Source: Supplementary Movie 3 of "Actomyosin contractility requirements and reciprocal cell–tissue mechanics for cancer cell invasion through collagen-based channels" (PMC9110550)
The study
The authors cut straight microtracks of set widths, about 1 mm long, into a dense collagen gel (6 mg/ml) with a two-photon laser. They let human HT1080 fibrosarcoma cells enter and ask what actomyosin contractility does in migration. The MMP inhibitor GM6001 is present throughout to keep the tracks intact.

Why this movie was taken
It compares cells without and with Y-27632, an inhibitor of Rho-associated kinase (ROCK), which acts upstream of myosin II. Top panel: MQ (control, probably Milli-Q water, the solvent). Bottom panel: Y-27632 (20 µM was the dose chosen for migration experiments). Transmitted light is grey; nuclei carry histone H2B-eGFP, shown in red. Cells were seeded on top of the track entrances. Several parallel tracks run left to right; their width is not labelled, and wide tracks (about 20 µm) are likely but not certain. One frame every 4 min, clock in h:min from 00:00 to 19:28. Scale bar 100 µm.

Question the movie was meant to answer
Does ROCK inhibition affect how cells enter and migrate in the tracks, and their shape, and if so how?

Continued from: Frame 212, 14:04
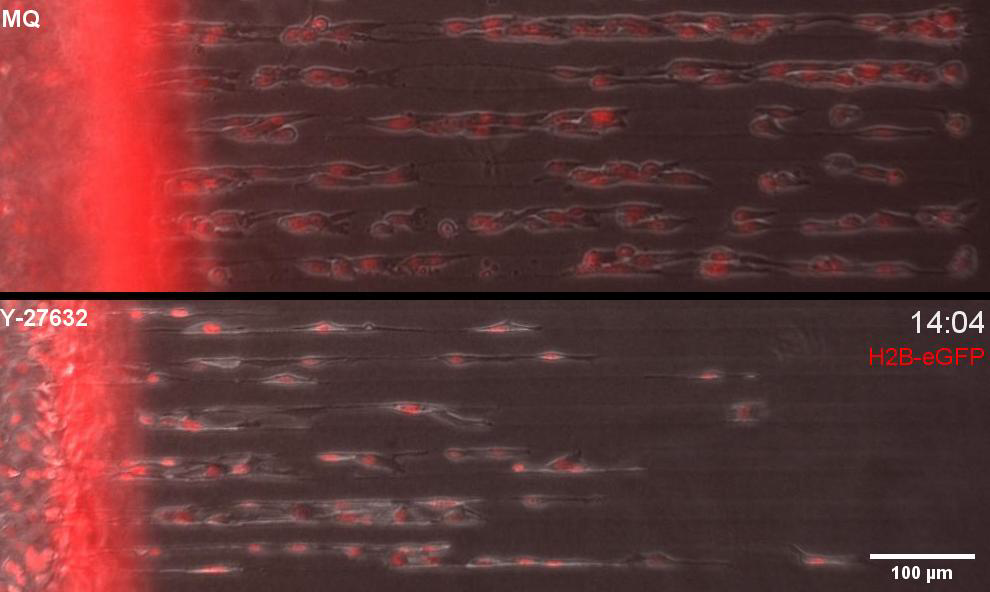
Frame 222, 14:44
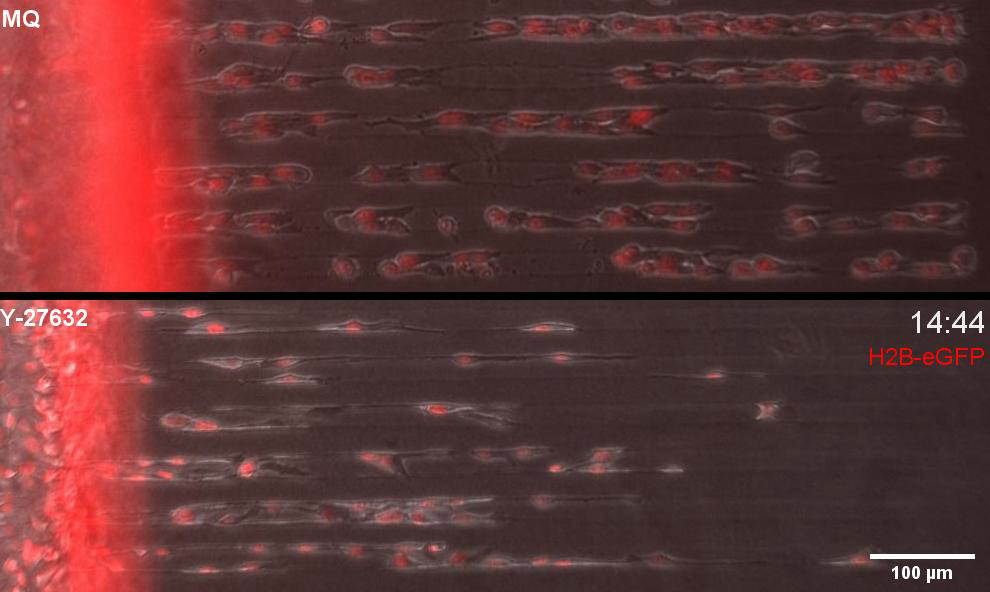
ROCK-inhibited cells narrow the gap this time, so low contractility makes progress uneven rather than uniformly slow. The deepest treated nucleus gains about 40 µm and several others 25-40 µm, near the control range. The H-shaped cell moves about 20 µm and shortens to a compact X as its rear arms draw in, so some treated rears release promptly, probably where adhesions are few. Other treated nuclei gain 10 µm or less while their processes stay long. One slender treated cell keeps creeping back, about 23 µm, until it lies level with a stationary cell on the opposite wall. A small treated cell rounds with bright, dense H2B, either entering mitosis or dying.

Free controls mostly gain about 35-50 µm. One leaves its neighbour, slips past a stationary rounded cell and joins the file ahead, covering roughly 90 µm, likely because the track leaves room and its contractile rear follows quickly. The control cell that reversed backs up another 35 µm, coming alongside one advancing the other way. Files keep packing from behind, with their fronts held at the far depth.

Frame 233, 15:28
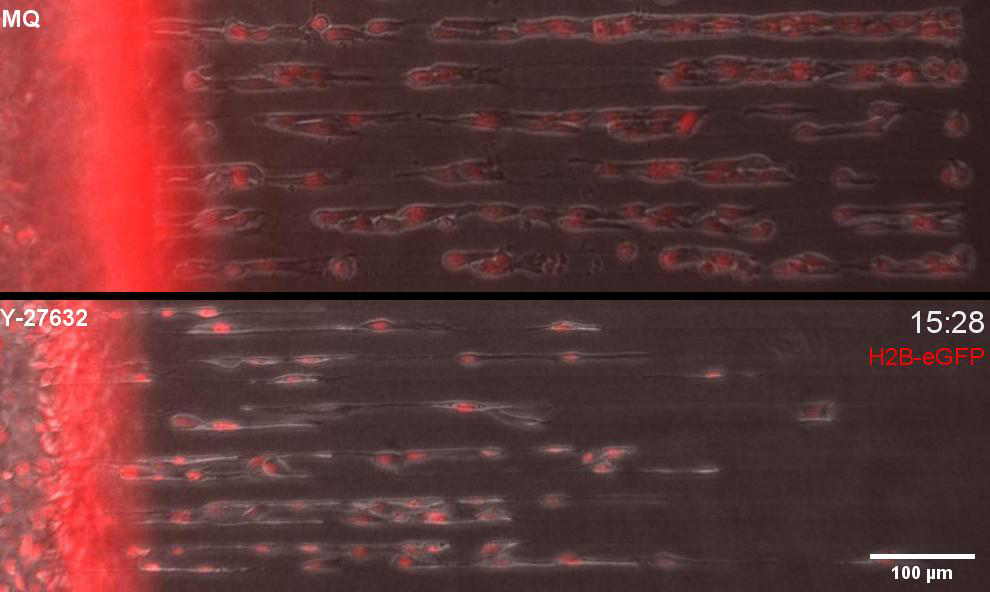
ROCK-inhibited cells again split into movers and stallers, with contraction probably too weak to release every rear reliably. The former H-shaped cell gains about 45 µm, changing from a compact X to a block braced across both walls, so a short body with few trailing adhesions can match the controls. Other treated nuclei gain about 20-27 µm or barely move. One front process extends about 30 µm while the nuclei behind hardly advance. Last note's rounded cell with dense H2B has become a less bright, irregular cell or pair, which favours division over death without proving it.

Free controls mostly gain about 40-55 µm. One compact cell covers roughly 80 µm, catches those ahead and helps link its track into a nearly continuous file. Near another entrance, a blunt-fronted control backs up about 45 µm while a neighbour slips past it deeper into the track. Reversal therefore does not need a dead end; contact or crowding could trigger it.

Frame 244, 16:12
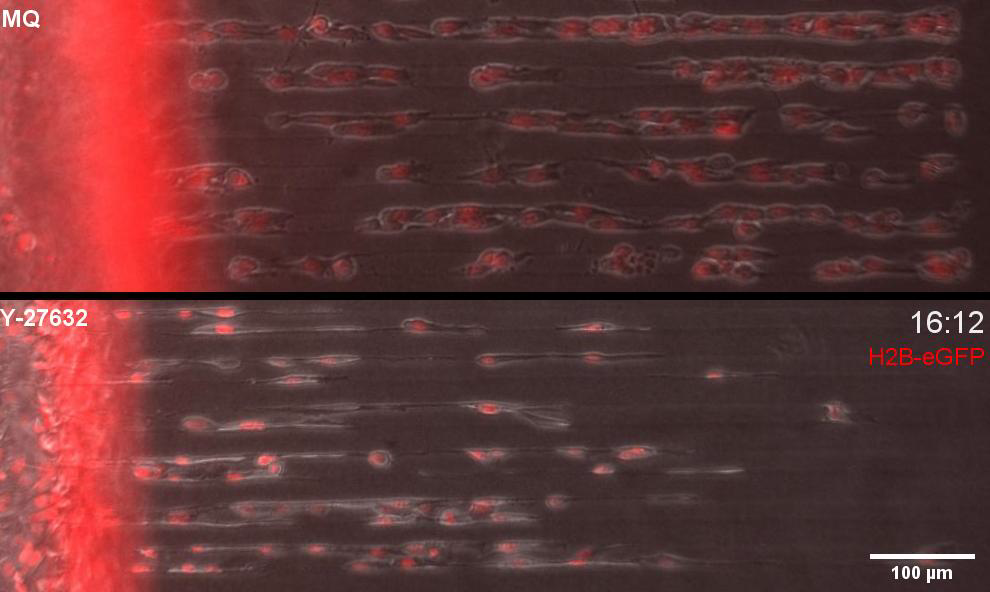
ROCK-inhibited cells still trail the controls on average, and fast bouts do not always last. The treated block-shaped cell gains only about 20 µm and draws into an irregular spindle with a thin process ahead, so compactness alone does not keep a cell fast. The treated cell furthest into the gel still gains about 40 µm, partly hidden by the scale bar, so it keeps a control-like pace after more than 700 µm of track. Other treated front nuclei gain about 0-35 µm. One stays put while its long process extends about 25 µm, again uncoupling protrusion from nuclear movement. A treated cell rounds up by 15:52 and stays round, possibly entering mitosis.

Free controls gain about 35-50 µm, and two groups in one track link into a longer file. A control cell breaks from its neighbour, briefly leaving a thin process between them, while a cluster of vesicles ahead shifts about 70 µm deeper to a stationary rounded cell. The vesicles look like remains of a dead cell, probably pushed or carried by the advancing one. Near an entrance, one rounded control becomes a touching pair, each with H2B signal, consistent with division.

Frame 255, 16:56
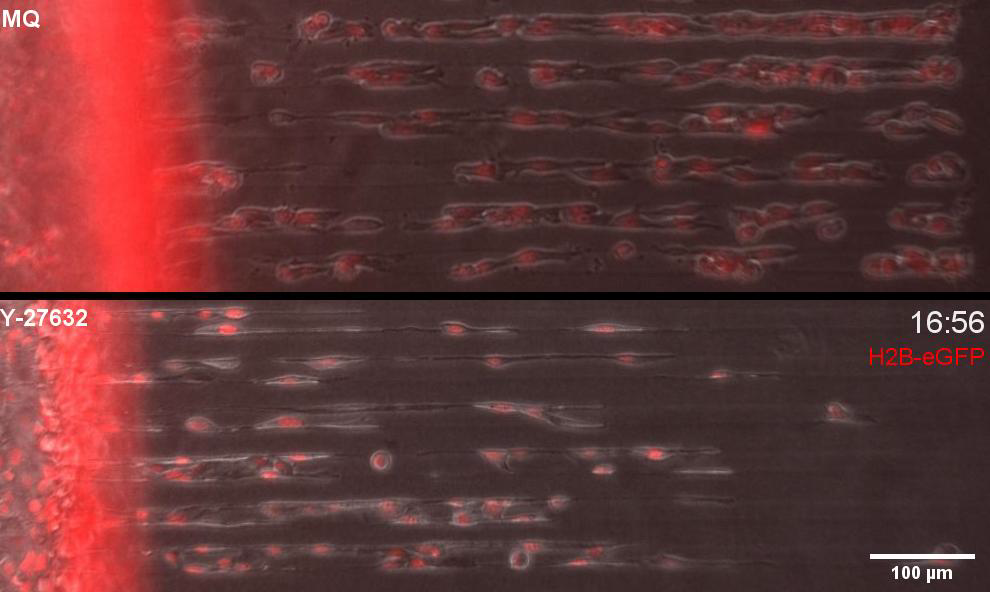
ROCK-inhibited cells still move in bouts, with front and nucleus sometimes coupled. The treated cell furthest into the gel gains about 15 µm, then stops roughly 760 µm from the reservoir with a rounded, bulging front. It has probably reached its track's end, at about the depth where controls queue, so low ROCK activity can slow the journey without preventing it. One treated cell carries nucleus and front forward about 35 µm; two others gain 30-35 µm. Another extends its tip almost 40 µm for only 10 µm of nuclear gain, while the former block-shaped cell stalls. The rounded treated cell is still one sphere over an hour after rounding, so prolonged mitosis or failing health are both possible. Another treated cell rounds by about 16:32, again showing that cortical tension remains.

Controls remain faster where track is open: one compact cell gains about 75 µm, as do cells reaching the far depth, where files pack further. The rounded control pair near the entrance travels about 55 µm together, overlapping. Control rear release also fails at times: one tail's bulbous end barely moves. Elsewhere, an elongated body without clear H2B signal separates behind an advancing file by 16:28 and stays put, perhaps a shed cytoplasmic fragment or a weakly labelled cell. Long tails are therefore not unique to ROCK inhibition.

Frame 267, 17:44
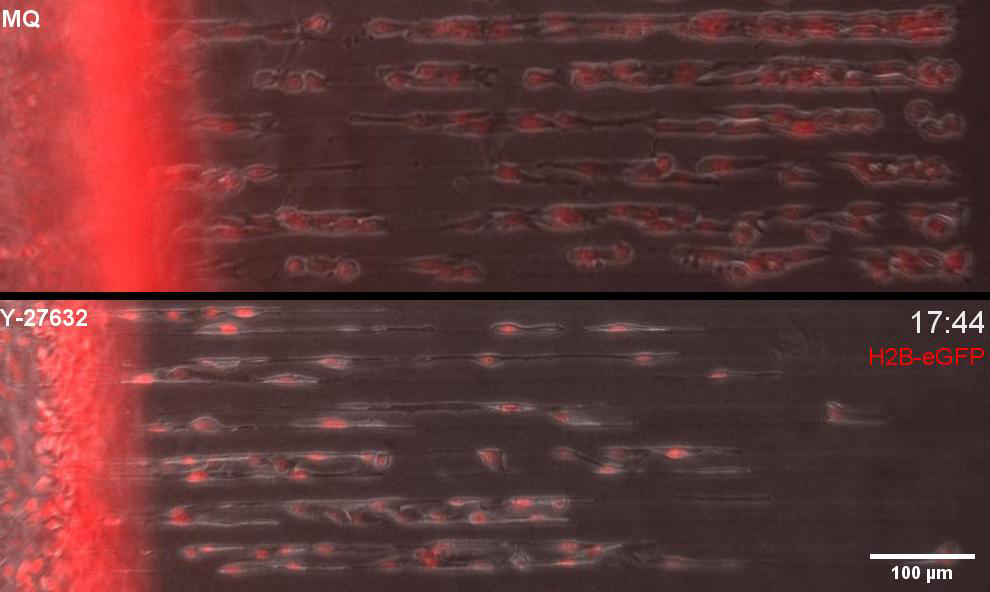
ROCK-inhibited cells still complete division, even after a long time rounded. The treated cell rounded since 15:52 shows two H2B masses inside its outline by about 17:08, before a neighbour's process reaches it. The one that rounded by 16:32 splits by about 17:04 into two bodies, each with H2B signal; one spreads and creeps back about 25-30 µm along the wall while the other stays round. Mitotic rounding lasted over an hour in the first cell, possibly because low contractility slows furrowing, although mitotic delay from other stress is as likely.

Between divisions, front and body advance together only now and then. One treated nucleus travels about 50 µm with its rear close behind and another about 40 µm, matching many controls, while others gain 10-25 µm or stall. The treated cell at the probable track end stays there, and the next furthest keeps its nucleus in place as its front extends about 10 µm.

Free controls gain about 40-70 µm. A front group reaches the far depth, leaving one rounded cell behind, while other cells slip past stationary rounded cells held at the wall. Elsewhere a spindle advances about 70 µm, meets a stationary rounded cell by 17:20 and then stops. Neighbours can therefore block or be bypassed, probably depending on where they sit in the track. Another control rounds within a group and bulges against the wall, possibly entering mitosis.

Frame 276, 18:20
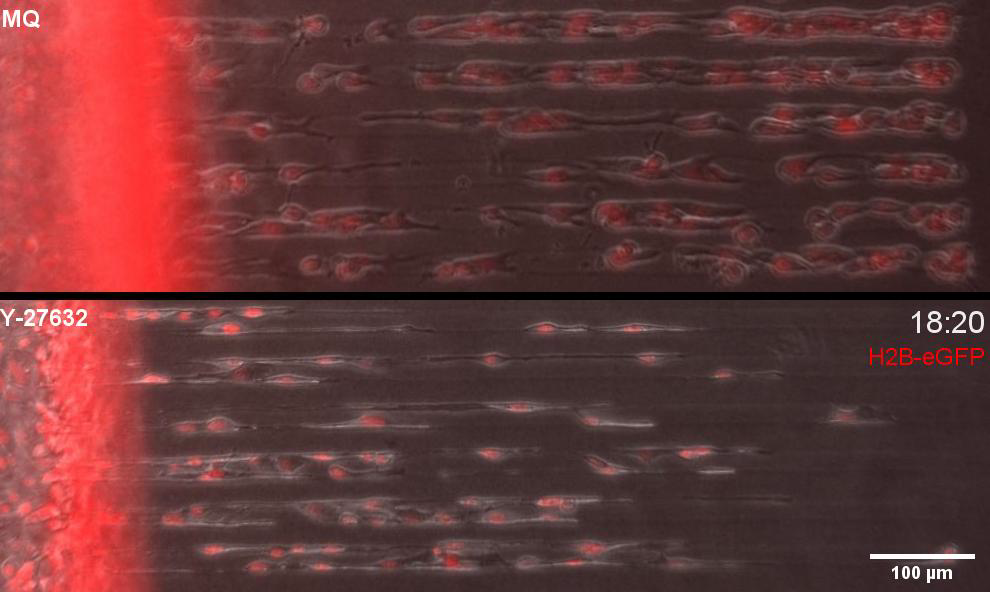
Control cells keep filling the tracks from behind, while ROCK-inhibited cells still alternate between bouts of movement and stalls. In 36 min free controls gain about 30-45 µm. In one track separate groups link into an almost continuous file reaching the far depth, and in another an advancing group closes onto the rounded cells held there. Space rather than contractility probably now limits many controls. An entering control pushes a forked front about 60 µm ahead of its nucleus, so branched, stretched fronts do not require ROCK inhibition.

Several treated nuclei match this pace, gaining about 25-37 µm, but the others gain 5-15 µm or barely move. One long front process advances about 20 µm with no nucleus close behind. The second-furthest treated cell goes from broad and wedge-like to a spindle while its nucleus gains only about 10 µm, so its actin and adhesions are still remodelling; the furthest waits at its probable track end. The two H2B masses of the recently divided treated cell stay close together on the wall, so its daughters have not yet moved apart.

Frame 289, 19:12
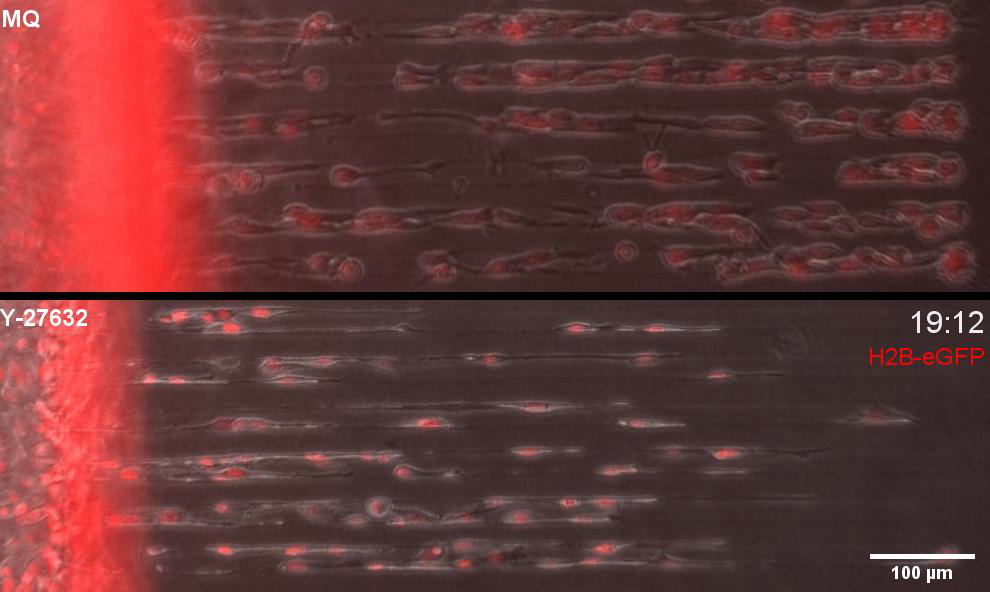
ROCK-inhibited cells still move in bouts, and good coupling goes with a compact body. One treated cell brings its nucleus about 55 µm forward in 52 min while shortening into a block. A crescent-shaped one gains about 60 µm, both control-like. Other treated nuclei advance 15-40 µm, and three hardly move, their long processes still stretched along the wall. Another front gains about 50 µm for 28 µm of nuclear travel, again protrusion leading the body. A treated cell rounds by 18:48 and stays spherical, probably entering mitosis. Two overlapping treated nuclei separate by about 35 µm, as daughters or passing neighbours.

The second-furthest treated cell gains about 28 µm, while the furthest stays at what is probably its track's end.

Controls pack further against the far depth, one group's rear closing by about 50 µm. Elsewhere, a control leaves its rounded neighbour and joins the file ahead, and another advances about 50 µm with a long front process. Most treated cells remain well short of the depth where controls queue, consistent with slowed, not abolished, migration.

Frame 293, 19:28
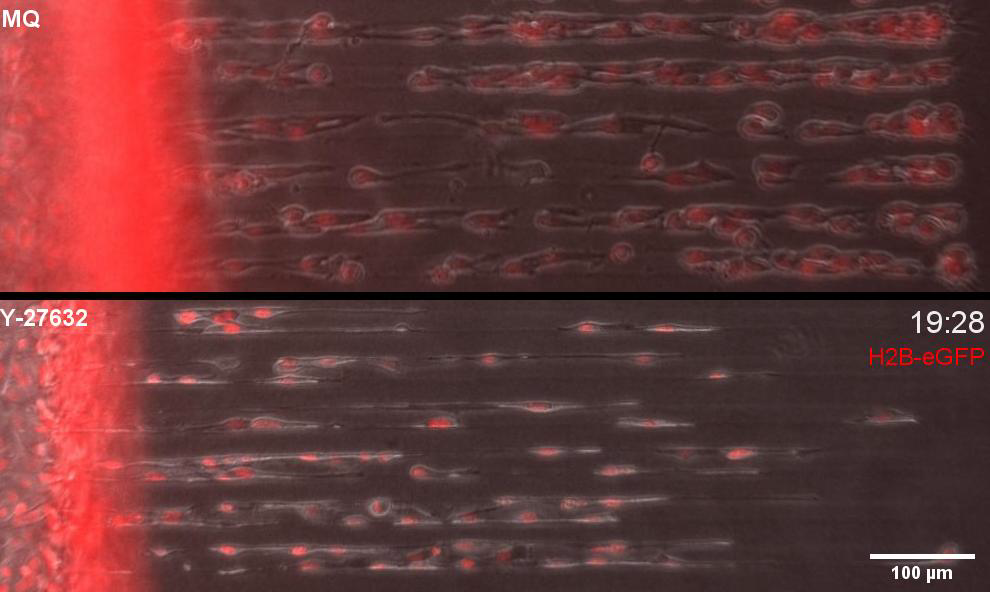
Control cells still change direction and re-pack around one another, while ROCK-inhibited cells creep or stall. In 16 min, one control backs up about 30 µm along a wall as another advances about 25 µm along the other side, until they touch and curl around each other. Contact may redirect them, but the reversal began before they touched. Two files tighten: one closes its rear by about 20 µm while its leading end draws back from the rounded cell at the far depth, and elsewhere a gap opens behind a packed front group.

The faster treated nuclei gain about 10-18 µm, others almost nothing, and long front processes persist. The treated cell rounded since 18:48 stays spherical, so mitosis remains unproven.

Over the whole movie, Y-27632 leaves entry, crawling, reversal and division possible, so full ROCK activity is not essential for them, but probably supports regular coupling of front, nucleus and rear. With ROCK inhibited, cells are typically slender and most advance less far, although one reaches its probable track end, and different starting positions and cell numbers weaken a simple distance comparison.

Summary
HT1080 cells use laser-cut microtracks as ready-made routes through collagen they cannot readily degrade under GM6001. At 00:00 control cells already occupy several tracks, while few ROCK-inhibited cells have emerged; by 02:28 treated cells are crawling in too. The control leader covers about 475 µm by 06:28, when it meets what is probably the track end and turns back; the treated leader covers about 340 µm in the same time. Later controls queue at that depth. Control nuclei advance by a median of about 34 µm per 40 min until 13:24 and 26 µm after that. Treated nuclei start near 28 µm, then slow to about 21, 17 and finally 10 µm, and isolated cells slow as much as crowded ones. One treated nucleus, alone on its wall, gains about 150 µm between 08:52 and 13:24, then under 20 µm by 19:28, but another reaches its probable track end by 16:56. Treated cells often extend their fronts while nucleus and tail lag, probably because weak myosin II contraction coordinates them poorly. Cells in both conditions turn back, and both divide inside the tracks: controls by 04:56 and 07:28, treated cells at about 03:24, 04:08, 10:20-10:48 and 17:04-17:08.

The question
ROCK inhibition does not prevent entry (02:28 onward), migration or reversal, but it slows nuclear progress and changes shape. Isolated treated cells are slender, about 16 µm across at the nucleus against 23 µm in controls (optical halo included), and stretch along one wall with long processes (08:52, 13:24, 19:28); controls are often broader, rounded or packed, although the shapes overlap. Speeds are similar in the first 5 h and diverge later, when many treated cells stall. Most treated nuclei remain short of the control queue at 19:28, though not all. The treated tracks hold fewer cells at 00:00, but seeding or time before filming could explain this, so an entry defect is unproven. Single fields, and track ends that stop control fronts early, limit any exact speed ratio.

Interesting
1. Treated cells usually follow one wall, yet a compact cell bridging both walls (14:04-15:28) advances well. Work from the same group describes HT1080 cells pulling in the walls of 20 µm tracks to fit their own diameter (PMC12998415). Low contractility may prevent this, leaving most cells on one wall. Confidence is moderate for the shape, low for the cause. Vary track width and image paxillin, phospho-myosin light chain and collagen reflection in 3D.

2. Cells reverse in both conditions. Controls turn back after meeting a follower (01:16), at the track end (06:28) and from the rear of a file (06:28-07:40); treated cells retreat about 130 µm (02:48-04:20) and 50 µm (08:20-09:12). After 05:00 backward steps are rarer in treated cells (1-5% of 40 min steps) than in controls (10-12%), as if low contractility also hinders repolarisation. I am confident of the behaviour, not its trigger. Compare sparse with dense seeding and open with closed tracks, tracking polarity with a Rac reporter.

3. From about 13:24 a thin process runs from a rounded control cell, fixed at one track's wall, into the collagen toward the next track and persists to 19:28; another appears by 16:12 and lengthens. I saw none in treated tracks. They could be protrusions probing existing pores despite MMP inhibition, or fibres or processes at another depth. Confidence is low. Use confocal stacks with membrane label and collagen reflection, plus a GM6001 dose series.

